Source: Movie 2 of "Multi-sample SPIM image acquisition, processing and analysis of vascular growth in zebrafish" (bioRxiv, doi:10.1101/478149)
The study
The authors build a light sheet (SPIM) workflow to mount, image and analyse up to five live zebrafish embryos at once over several days, and use it to measure the volume of the blood vessel system during development.

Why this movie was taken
It shows three different embryos from the same experiment, one per row. Cyan is Tg(kdrl:EGFP), which marks the vascular endothelium (vessel walls); magenta is Tg(GATA1a:dsRed), which marks red blood cells. The fish line has a casper background to suppress pigment; embryos were immobilised with α-bungarotoxin RNA injected at the one-cell stage and held in FEP tubes in 0.1% agarose. Frames are stitched maximum intensity projections, 20 min apart. The printed clock runs from 20:00:00 h to 83:20:00 h; it is probably hours post fertilization, but this is not stated. Scale bar 0.5 mm.

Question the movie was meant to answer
How do the vessels and the red blood cell signal change over several days in each embryo, and how do the three embryos compare?

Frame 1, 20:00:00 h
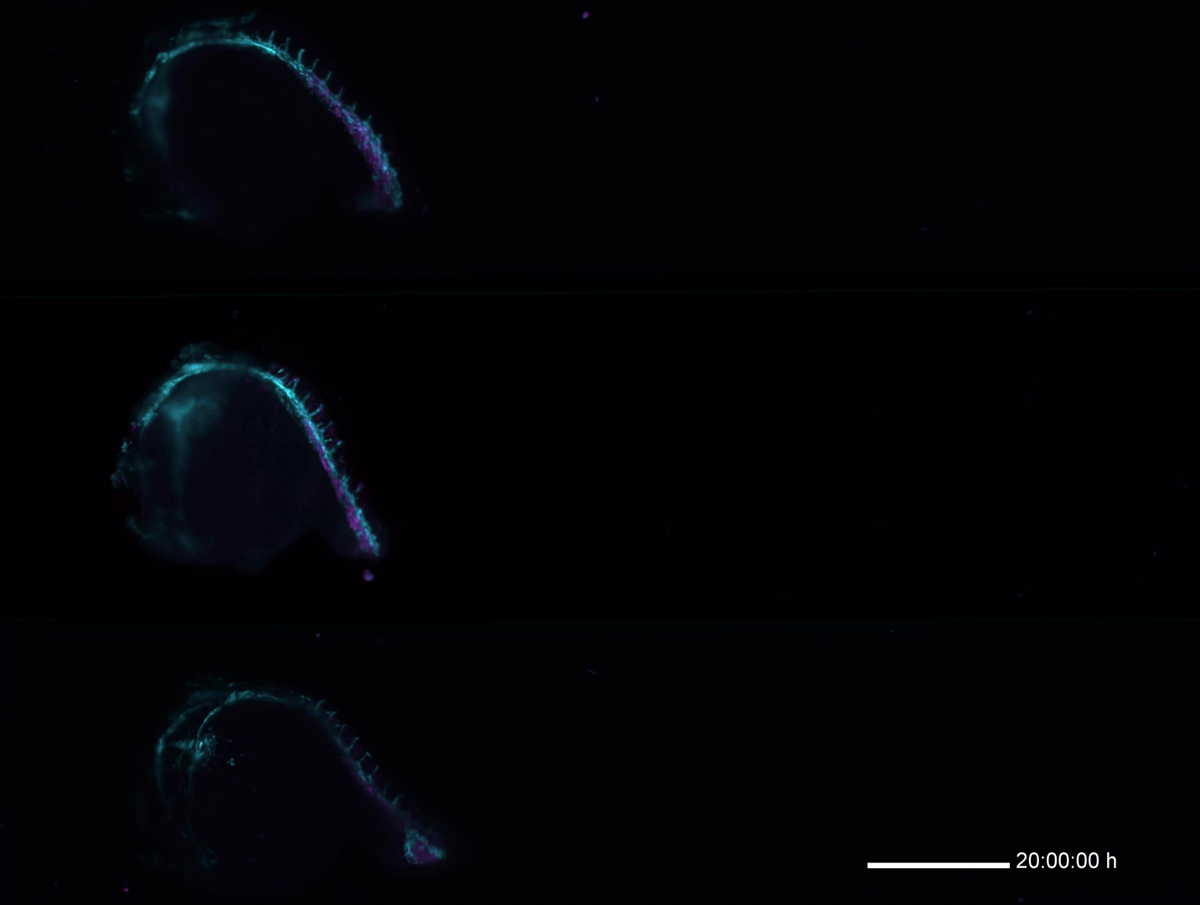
Each embryo is building a closed circulation, with endothelial cells making the vessel walls and primitive red blood cells that will fill them. In zebrafish, angioblasts from the lateral mesoderm gather at the midline to form the dorsal aorta and cardinal vein. Intersegmental vessels then sprout from the aorta between the somites, guided largely by VEGF, while the first red cells arise in the intermediate cell mass and enter the blood when the heart starts driving flow, at about 24 to 26 hpf. The movie will test how reproducibly this network extends and fills with blood in three siblings.

All three embryos are now at the start of sprouting. The kdrl reporter traces an axial cord curving over the yolk, with short, regularly spaced intersegmental sprouts on its dorsal side that have not yet visibly joined. The GATA1a reporter is concentrated along the posterior trunk and tail beside this cord and is not evident in the head, so the red cells are probably still at their birthplace and not circulating. That fits about 20 hpf, if the clock is developmental age. The third embryo shows paired head vessels, a small cluster of kdrl-positive cells at the edge of the yolk under the head, possibly early endocardium, and a compact tail-tip cluster, probably a tail bud bent out of the plane. The tails are short, leaving empty medium to grow into.

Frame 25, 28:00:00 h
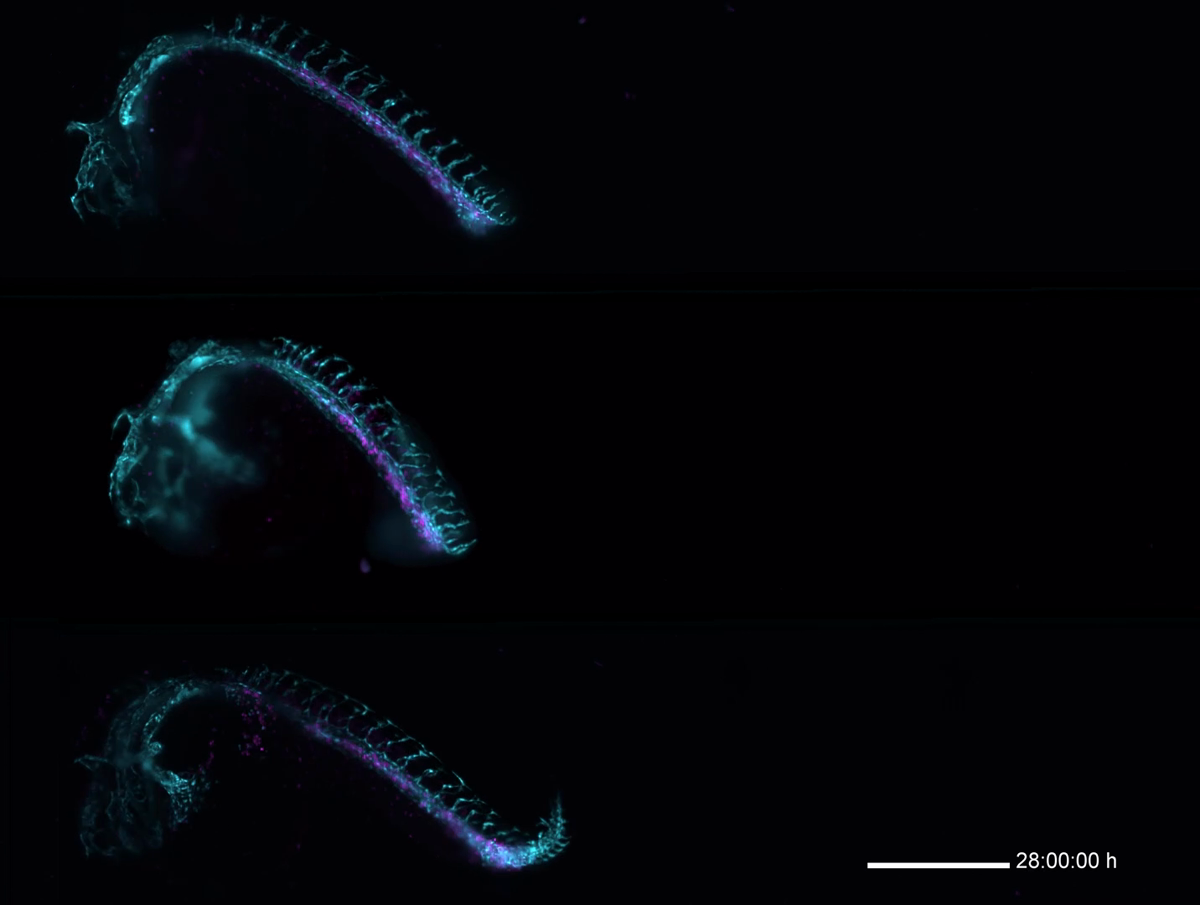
Sprouting angiogenesis now dominates in all three embryos. Intersegmental vessels have lengthened steadily, and the anterior ones, which are furthest along, carry forked or T-shaped tips near the dorsal edge. In zebrafish such tips meet their neighbours to form the dorsal longitudinal anastomotic vessel, but a continuous one is not yet clear here. Shorter sprouts near the tail tip reflect the head-to-tail order in which somites mature. The axis extends as new segments are vascularised, while endothelial cells build a branching head network. In the third embryo, kdrl-positive cells under the head spread from a small cluster into a bright funnel with a fan of separate cells over the anterior yolk, probably the endocardium and its venous inlet.

Most GATA1a-positive cells remain packed along the axial vessels, but the first ones are leaving. In the third embryo, scattered cells appear over the anterior yolk from about 27 h, and some line up toward the kdrl-positive fan, as expected for blood draining to the heart. The first embryo shows a faint, blurred arc over the yolk from about 27:40 h, probably the same event on its far side. The second has at most isolated cells there, so the third leads only slightly, if at all. The third's tail bud has opened into an upturned, sprouting tail.

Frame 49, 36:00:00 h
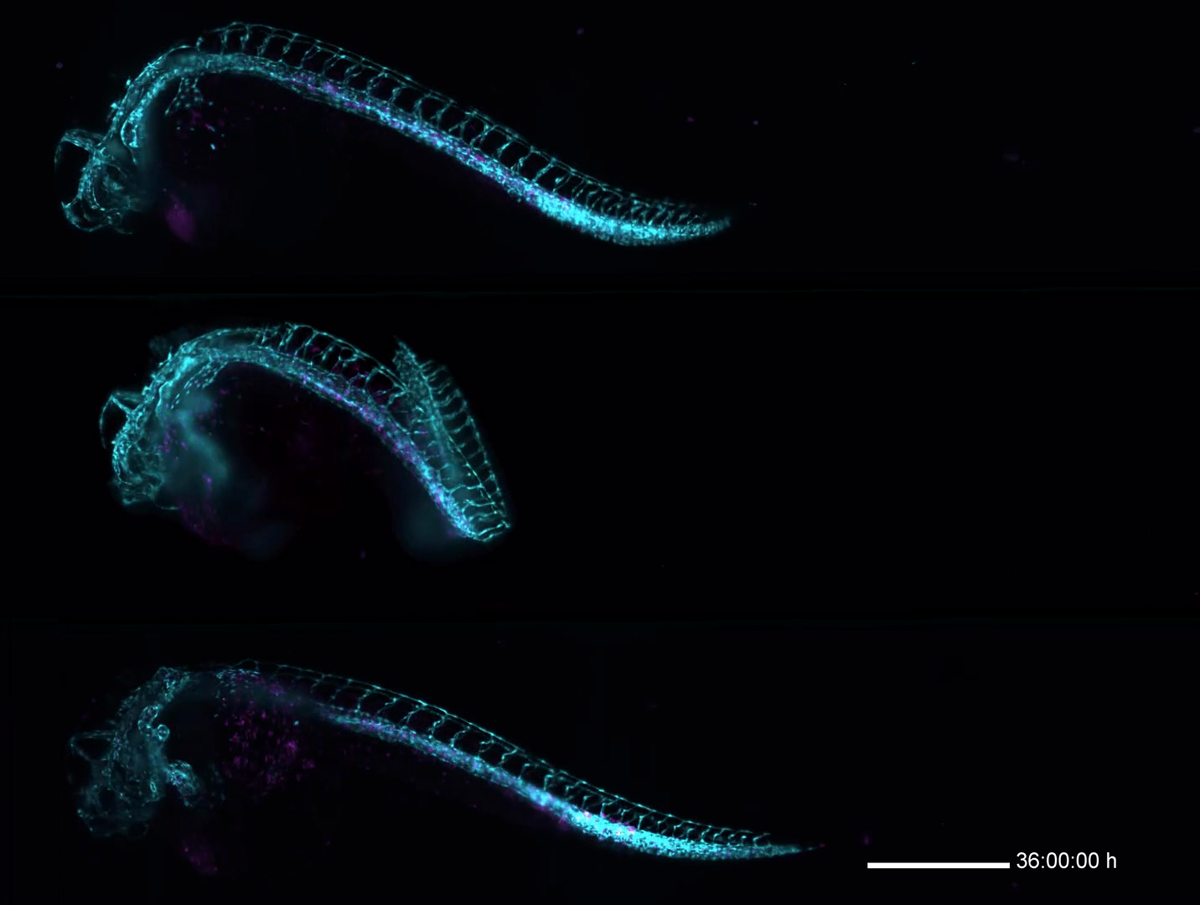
Separate sprouts have now become a connected network. Neighbouring intersegmental vessels have joined through their forked tips into a dorsal longitudinal anastomotic vessel, nearly continuous along the trunk by 36 h. The newest tail segments still carry short sprouts. From about 32 h, dense kdrl signal spreads along the ventral tail of the first and third embryos, probably the caudal vein plexus, which in zebrafish sprouts ventrally from the vein under BMP control.

Circulation now seems to be under way in all three. In the first embryo, the blurred arc over the yolk brightens to about 30 h, then a compact GATA1a-positive patch forms below the head from about 30:30 h, probably blood collecting before the heart. In the second, red cells reach the front of the head at about 30 h and the area below it by about 34 h. The onsets differ by only a few hours. The cells are probably returning along the future common cardinal veins: near the end of the interval, the first kdrl-positive cells descend from the trunk onto the first embryo's yolk. The weaker axial signal need not mean cell loss, since fast-moving cells are captured poorly.

The second embryo's tail grows folded back along its trunk, perhaps mechanically trapped, yet still forms regular segmental vessels.

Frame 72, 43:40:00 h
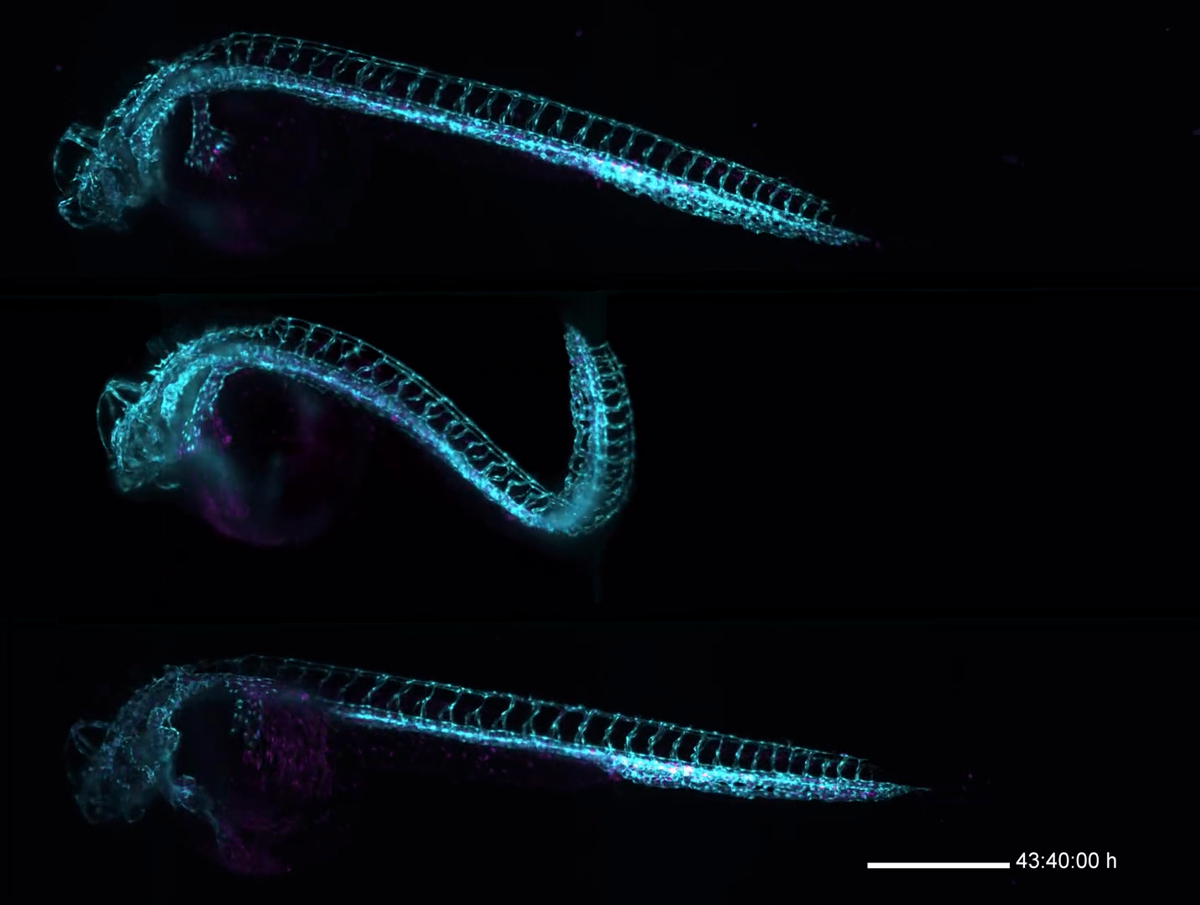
The embryos are now extending and refining the connected network, while a venous return route takes shape over the yolk. In all three, kdrl-positive endothelial cells spread ventrally from the trunk as a speckled strip, probably the common cardinal vein. Red cells were already scattered over the yolk when little wall was visible there, most clearly in the third embryo. This fits lumen ensheathment, known from other zebrafish work, in which migrating endothelial cells enclose blood already flowing over the yolk.

GATA1a signal over the yolk becomes hazier or streakier, probably because cells move during exposure. A bright patch persists at the front of the third embryo's tail plexus, perhaps slow or retained blood cells.

The caudal plexus opens into a mesh, and the dorsal anastomotic vessel extends tailward. The second embryo's tail gradually unfolds, supporting mechanical constraint over a fixed deformity, and its segmental vessels stay regular.

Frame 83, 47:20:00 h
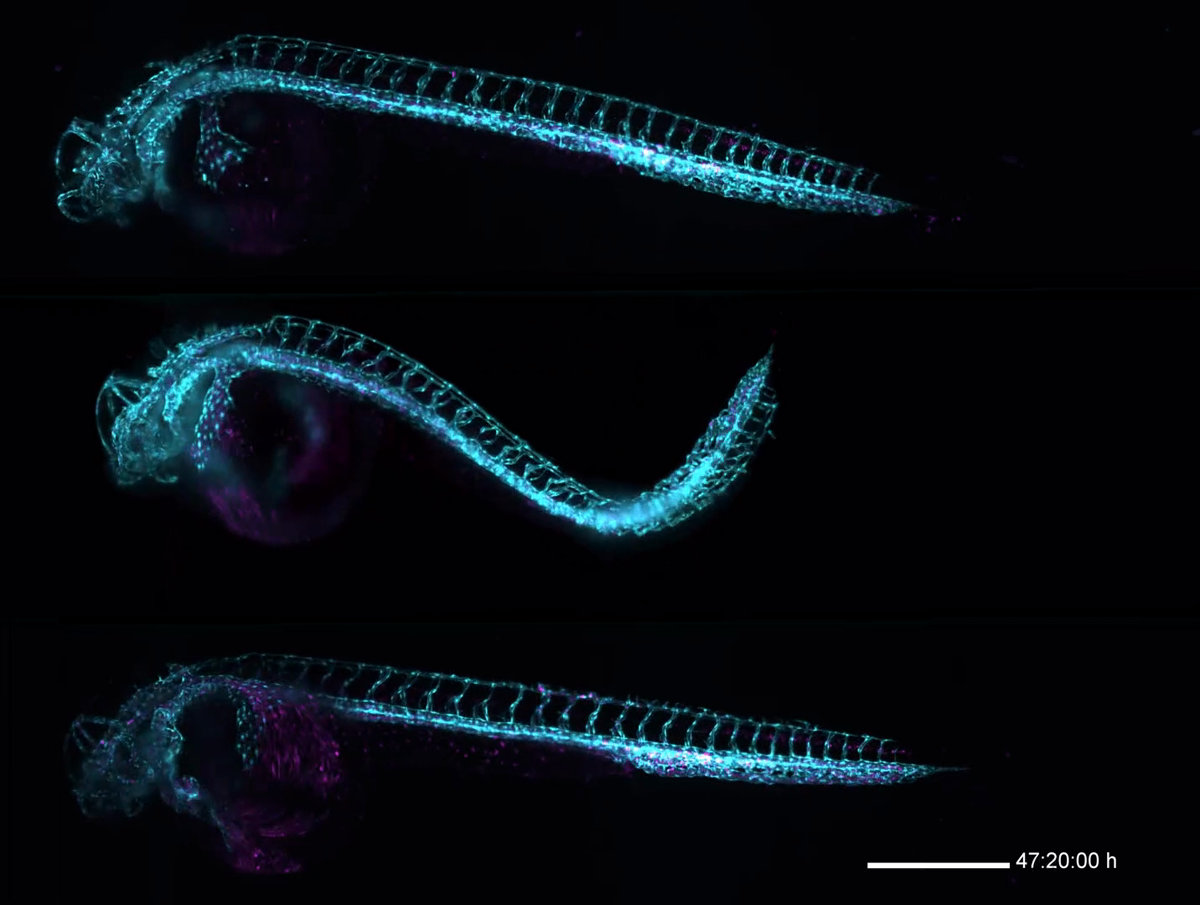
The endothelium is still building the venous return over the yolk. In the first embryo the presumed common cardinal vein widens ventrally from a narrow strip into a fan of separate kdrl-positive cells. In the third, more endothelial cells line the front edge of the streaming red cells. Red cell signal still extends well beyond the visible wall, which supports lumen ensheathment, though deep or dim endothelium could be missed.

The overlapping kdrl and GATA1a signal at the front of the caudal plexus persists in the first embryo as well as the third. It may include retained blood or new erythroid progenitors, since the zebrafish posterior blood island produces them at about this age. GATA1a-positive spots also lie between dorsal tail vessels and beyond the first embryo's tail tip, so not all of this signal can be assigned to perfused vessels.

The second embryo's tail opens steadily over hours, too slowly for muscle twitching and despite paralysis. Axial growth and notochord stiffness probably push against yielding agarose, while the vessel network bends with the tissue and stays connected.

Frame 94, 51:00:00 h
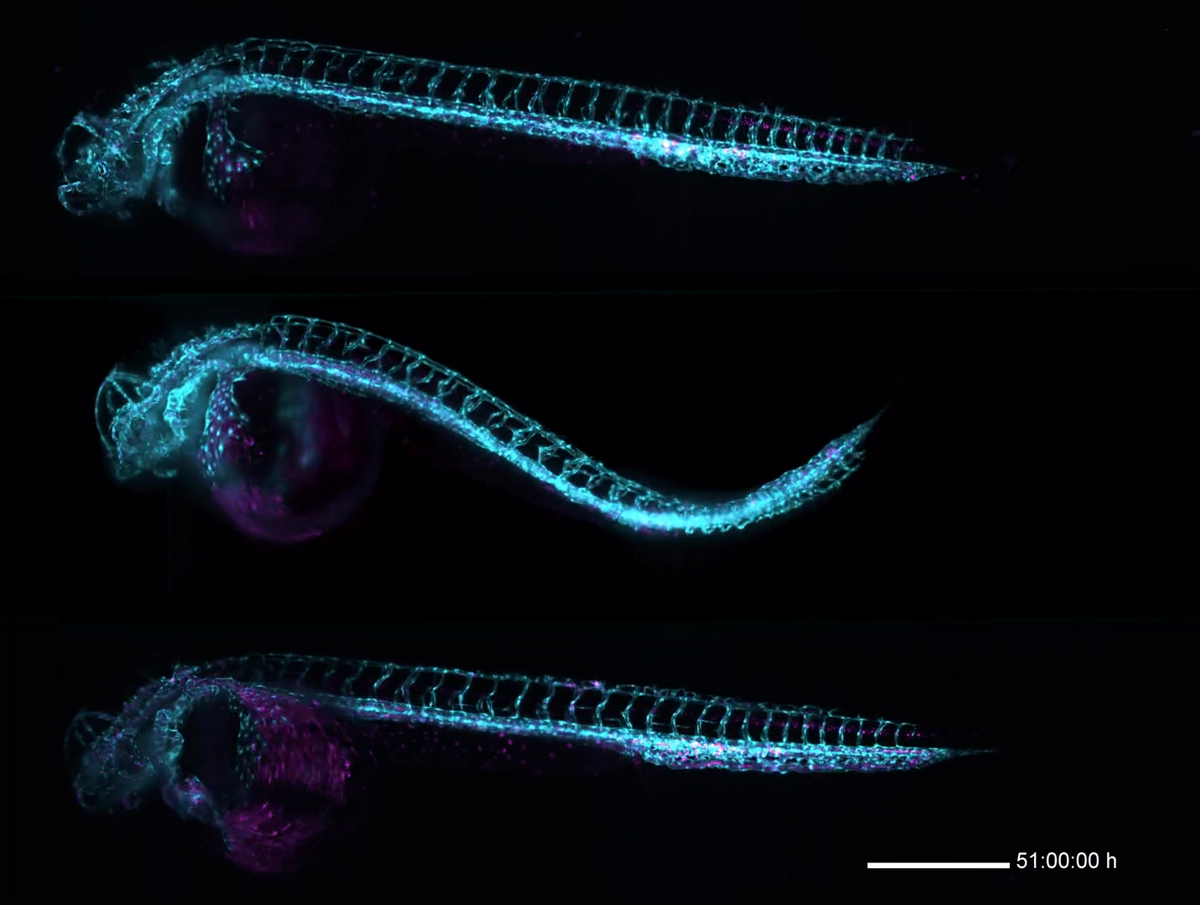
The embryos are now mostly remodelling and stretching a trunk network that is already laid out, while the wall of the venous return is still being built. The segmental ladder keeps its pattern, the first and third embryos' tails lengthen modestly, and the caudal plexus resolves into a clearer mesh. In zebrafish, flow and fusion of vessel loops shape this plexus, and it provides a niche for blood stem cells.

The second embryo's tail opens steadily from a deep hook to a shallow curve, but its segmental vessels still lie on the side opposite to those of the trunk. The axis therefore appears twisted as well as bent, and is unbending sooner than it untwists.

In the third embryo, red cells form long parallel arcs over the yolk, as expected for sustained flow toward the heart. Endothelial cells catch up with them: visible kdrl-positive cells over its yolk rise from about 35 to 45 by 49:40 h and are still increasing, with the front edge extending ventrally and the first cells appearing within the stream. This supports lumen ensheathment. The first embryo's fan gains little after about 49 h.

GATA1a-positive spots stay in a row between the first embryo's dorsal tail vessels, which argues against flowing blood; trapped cells or off-target reporter expression are possible. Those beyond its tail tip shift with the tail, so they probably sit in the fin fold.

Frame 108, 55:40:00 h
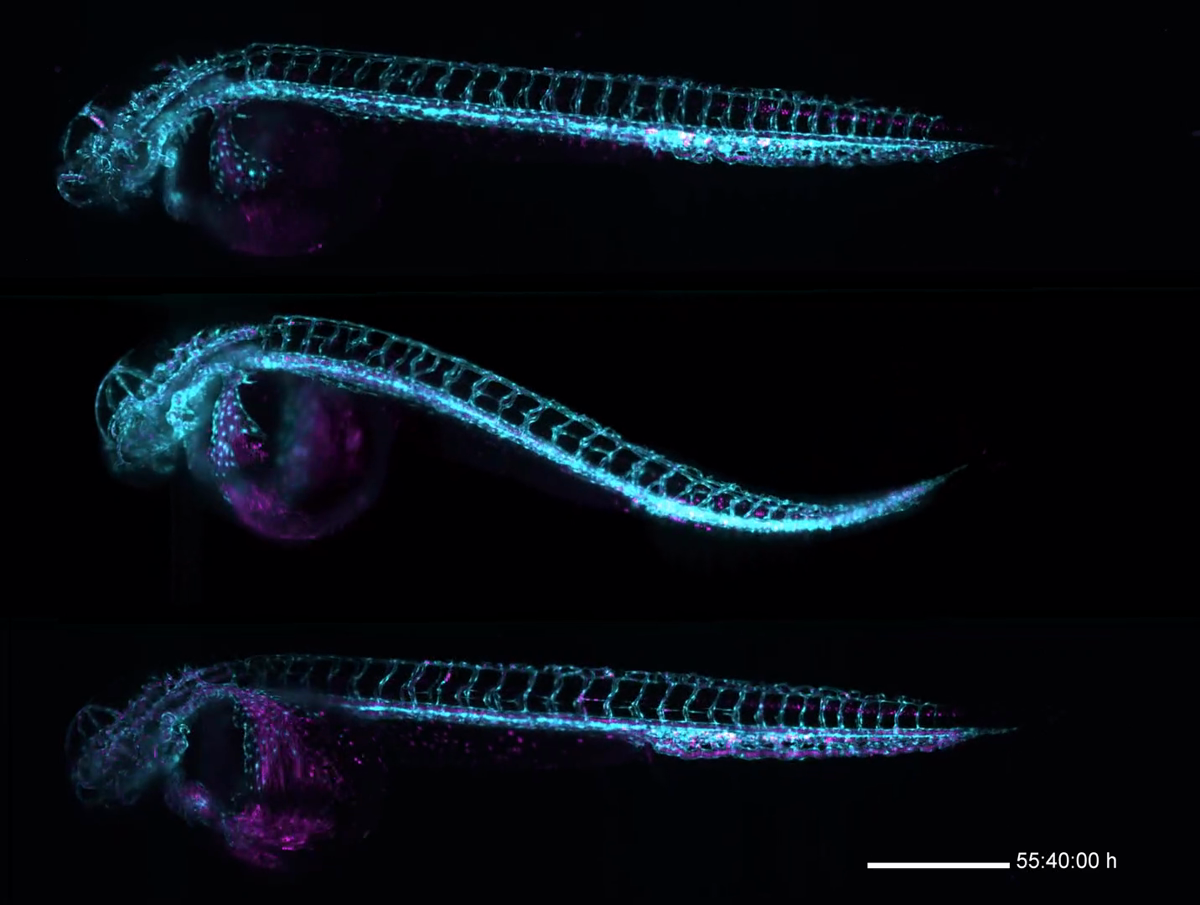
The second embryo's body axis is now untwisting as well as unbending. The reversal point moves steadily tailward, so segmental vessels that lay on the opposite side come to line up with the trunk's, and by 55:40 h the visible tail ladder is dorsal almost throughout. The vessels keep their spacing and connections, so the twist was probably imposed from outside on normally patterned tissue. The other two tails lengthen slightly.

In the third embryo, the venous wall now reaches across the blood: kdrl-positive cells lie throughout the red cell stream over the yolk, and their number levels off at about 60 from 52 h. The stream itself covers a somewhat narrower area of yolk, perhaps because the venous route is narrowing, though flow varies between frames. GATA1a signal recurs in a few trunk segmental vessels and streaks the ventral caudal plexus, suggesting that blood enters lumenised side branches and drains toward the caudal vein.

GATA1a spots between dorsal tail vessels now show in all three embryos, and in the companion movie of the first they are visible from both flanks. Such a shared pattern makes trapped cells less likely than off-target expression or autofluorescence in a specific tissue.

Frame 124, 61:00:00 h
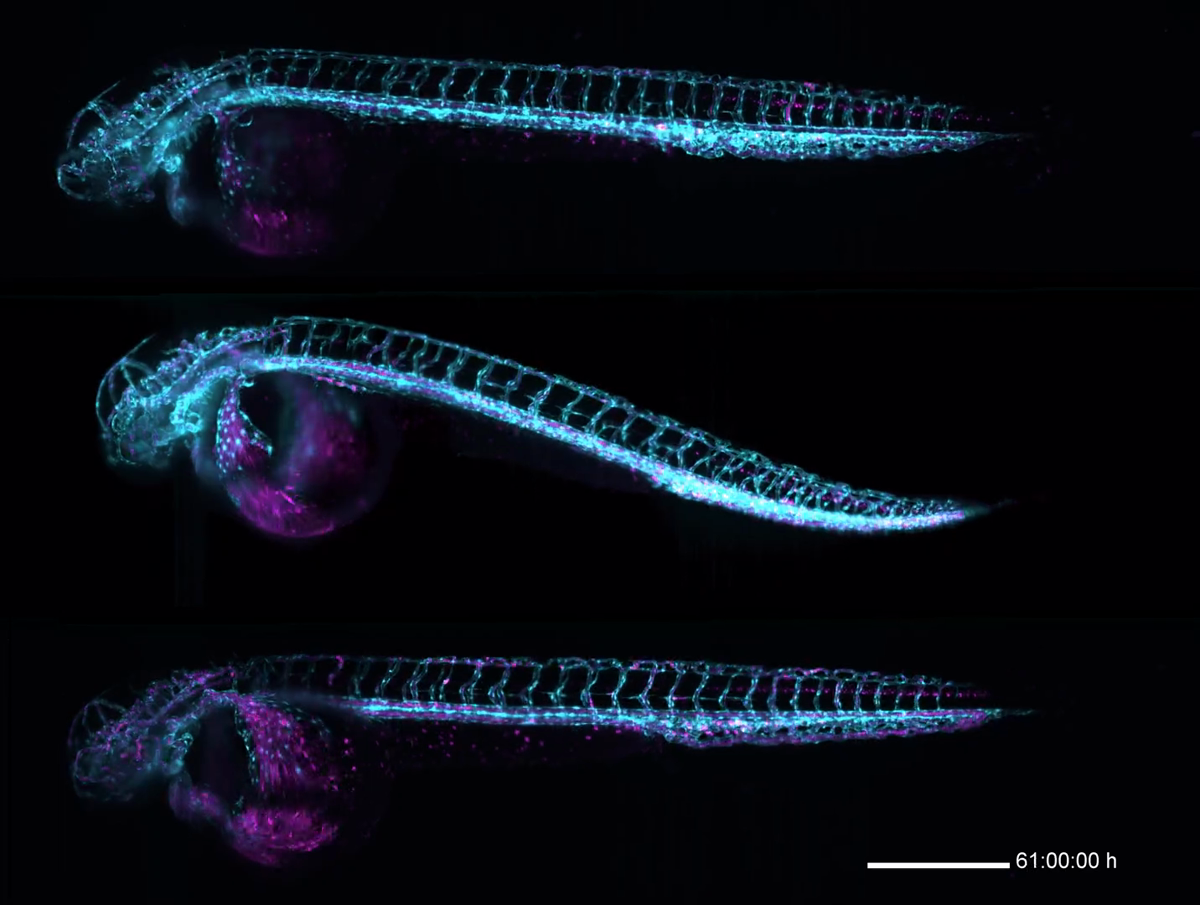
Blood is now filling more of the established network, most clearly in the third embryo. GATA1a signal appears along more of its trunk and tail segmental vessels, stretches of the dorsal anastomotic vessel, and vessels of the hindbrain. Individual vessels vary between moments, as passing blood would. The dorsal vessel also gains signal relative to the axial vessels, so this is not simply a brighter reporter, and more of these vessels probably have open lumens. Short kdrl-positive side branches persist partway up some segmental vessels. At this level and age in zebrafish they could include parachordal lymphatic precursors, though kdrl alone cannot show that.

In the first embryo, the endothelial fan over the yolk narrows gradually, probably as the common cardinal vein remodels. The third embryo's red cell stream, narrower at 55:40 h, broadens again by about 60 h, so its width follows flow from hour to hour and shows no lasting narrowing yet.

The second embryo's tail keeps unbending, with its ladder now dorsal nearly to the tip and still connected. GATA1a spots in the third embryo's tail form a thin row at one constant level across segments, favouring a fixed tissue source.

